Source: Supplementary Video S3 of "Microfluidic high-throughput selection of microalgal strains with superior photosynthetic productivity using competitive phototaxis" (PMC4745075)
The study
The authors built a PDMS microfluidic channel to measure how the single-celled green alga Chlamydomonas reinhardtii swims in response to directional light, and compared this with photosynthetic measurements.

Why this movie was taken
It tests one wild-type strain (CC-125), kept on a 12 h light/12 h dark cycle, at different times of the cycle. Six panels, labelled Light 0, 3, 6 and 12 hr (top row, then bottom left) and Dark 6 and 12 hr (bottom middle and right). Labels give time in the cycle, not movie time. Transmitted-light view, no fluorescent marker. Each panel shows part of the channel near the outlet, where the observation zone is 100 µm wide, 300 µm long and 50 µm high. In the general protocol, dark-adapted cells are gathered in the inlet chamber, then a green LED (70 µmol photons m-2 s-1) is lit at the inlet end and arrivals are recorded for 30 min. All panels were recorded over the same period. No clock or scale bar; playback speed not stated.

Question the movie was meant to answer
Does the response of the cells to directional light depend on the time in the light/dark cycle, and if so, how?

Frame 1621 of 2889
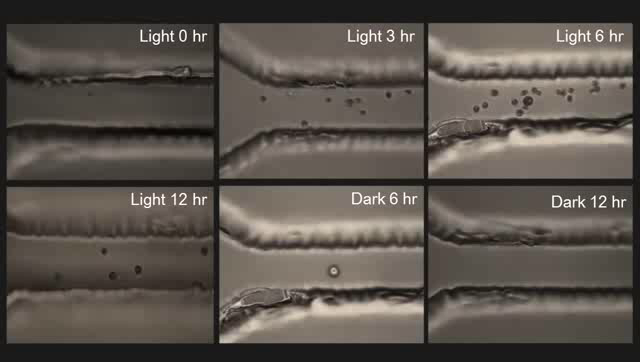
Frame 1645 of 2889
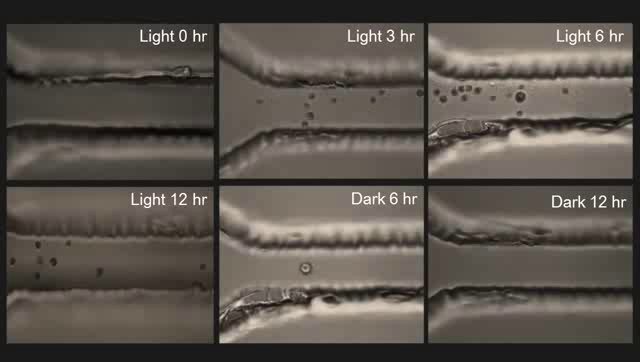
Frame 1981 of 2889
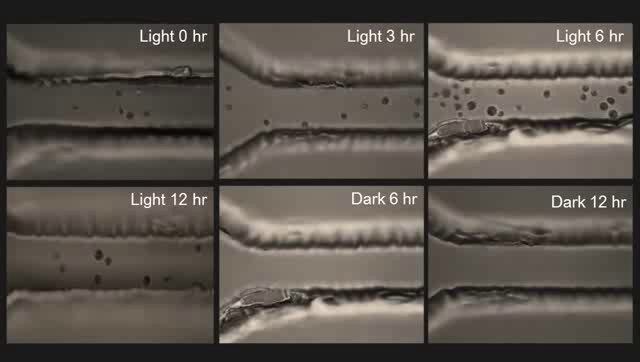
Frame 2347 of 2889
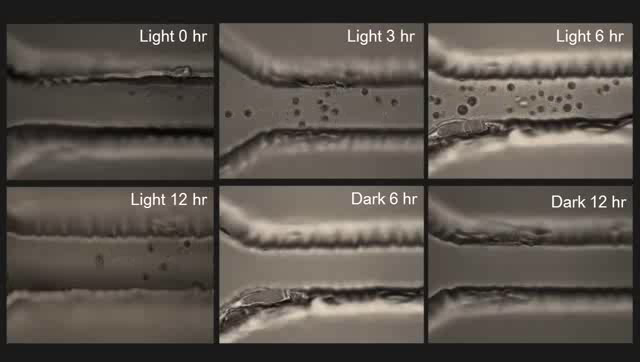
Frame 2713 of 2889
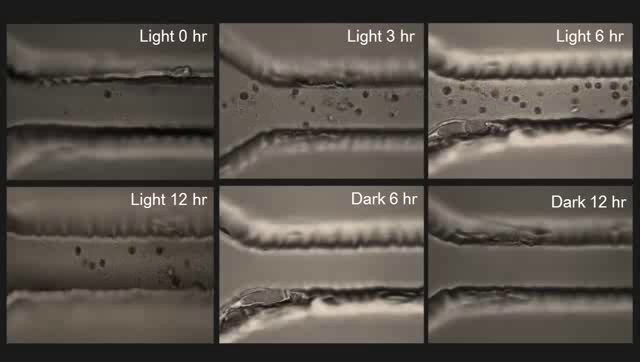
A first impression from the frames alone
Light 3 hr cells end more crowded than mid-day cells yet swim more slowly, so density and flow rank the samples differently. Seen: Light 3 hr numbers climb from a few to a dozen or more near 1500 and nearly thirty at 2887, while Light 6 hr is near a plateau with bursts. Earlier tracking put Light 3 hr speed at about two-thirds that of Light 6 hr. Inference: a phototactic bias that builds with lamp exposure, or a delayed front of slower swimmers. Counting cells in view would overstate the Light 3 hr response, and a short recording would understate it.

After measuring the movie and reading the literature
Morning algae arrive later, not denser than midday
In one recording each, algae sampled 3 hours after lights-on fill the end of the channel more gradually and swim about a quarter to a third slower than midday algae; they look more crowded only in the last moments, and the paper's own arrival curves already show the lag and partial catch-up.

Two samples of one alga, taken 3 h after lights-on and at midday, swim away from a lamp to the channel outlet. The reader claimed that morning cells end more crowded, swim more slowly, and so rank differently by density and by flow.

The last part fails. Density and flow rank the two panels alike in 4 of 4 quarters and at 3 of 3 detection thresholds: in the last quarter Light 3 hr has 4.7 fewer moving cells and 0.40 fewer crossings per five frames, both intervals excluding zero. Light 3 hr is denser in only 19 of 143 last-quarter frames. The reversal belongs to the final moments, as Light 6 hr falls from a burst; there the density excess depends on threshold and the crossing difference is unresolved.

The slower swimming holds, in one recording each: 14.4 against 19.0 px per five frames, or 0.68 by medians. So does the rise in Light 3 hr, from 1.2 to 11.2 cells per 160 px. One result supports the reader's caution: late in Light 3 hr, density rises by half while crossings stay level. Density times speed disagrees, and cells lost in crowds could explain it. The authors count gate crossings, so their data do not depend on cells in view.

Seen is a lag; its cause is untested. Video S2 carries a clock, and its cells move at about 80-110 um/s (with the 100 um width as scale). If Light 3 hr cells swim alike, the clip covers only 3-4 of 30 minutes. That is inference, and it assumes equal playback. The clip would then show the climb of the arrival curve, which Supplementary Fig. S1a already plots: Light 3 h far behind at 5 min, about three-quarters of Light 6 h at 8 min, and level or above only in the tail. Level crossings late in Light 3 hr fit a steady climb less well.

Slower swimming should delay a front, but speed alone does not order the four panels measured: Light 0 hr is fastest yet sparse, with a later published peak. A strengthening response is possible, since light history alters phototaxis in this strain, but early arrivals already run straight and no gain in directedness is resolved. Upstream cells, loading and start time cannot be seen here, so these mechanisms cannot be separated.

The nearest known result is the source paper itself; a 2025 study also finds fastest photoaccumulation at mid subjective day. What remains is a speed ranking by time of day that I did not find in the parts read. It needs repeats.

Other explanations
Likelihoods overlap because mechanisms can coexist.
1) Delay set wholly by slower swimming (about 15%). For: Light 3 hr is slower; 30 mm at 80 um/s takes about 6 min (inference). Against: Light 0 hr is the fastest of 4 panels measured yet sparse, and its published peak is later, about 13-14 min, while Light 3 and 6 hr peak together. The proper test, delay against distance over speed, needs a start time the movie lacks.
2) Directional bias strengthening with lamp exposure (about 15%). For: density keeps rising; light history alters phototaxis in this strain (PMC5471259). Against: early Light 3 hr cells already run straight to the outlet; right/left excess is 0.06 [-0.19,0.27] in the first quarter and 0.29 [-0.42,0.55] in the last, so no gain in directedness is resolved. Not excluded: non-responders are upstream, out of view.
3) Crowding by slower or turning cells at the outlet in late Light 3 hr (about 25% as a contributor). For: density up, crossings level; near-stationary cells rise from 0.6 to 2.1 per frame. Against: density times speed rises, and lost detections could flatten crossings.
4) Unequal loading or residual flow (about 20% as a contributor). For: one device per panel. Against strong flow: no clear centre-fast profile in Light 3 or 6 hr; a large Light 3 hr cell stays or moves both ways while others pass. Fig. S3 reports no arrivals without light in 8 strains under continuous light, against general flow, but not for these recordings.
5) Framing or threshold artefact: explains 'nearly thirty', not the speed difference.
6) Different playback rate between panels: not excluded by pixels; the caption says the same period.

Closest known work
Nearest: PMC4745075 (source; opened; Fig. S1 viewed): same experiment, lag and catch-up already plotted; left over is only the speed by time of day. PMC12664618 (passages opened): population photoaccumulation after LD 12:12 is fastest at mid subjective day and lowest at mid subjective night; same day-phase dependence, no single-cell speed in the passages read. PMC5471259 (passages opened): CC125 swims at 78 +/- 11 um/s and its phototactic sensitivity falls over about 32 s of light; shows light-history effects in principle, in positive phototaxis and without time of day.

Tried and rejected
Four-frame constant-velocity linking: too few tracks and a high chance rate in Light 6 hr (526 found, about 183 expected by shuffling). One absolute threshold: over-counted the brighter Light 6 hr panel; replaced by contrast-scaled thresholds, checked at four and three levels. Matching S2 tracks to the Light 3 hr panel to fix its start: no match seen. Video S4 as a repeat: speeds too uncertain. Absolute flow: density times speed is 2-3 times the direct crossings, and synthetic cells show the crossing count is biased low, so neither is quoted as a rate. Light 0 v Light 12 hr in the last 20 frames shows higher crossings at lower density at 2 of 3 thresholds; short and chosen afterwards, so not claimed.

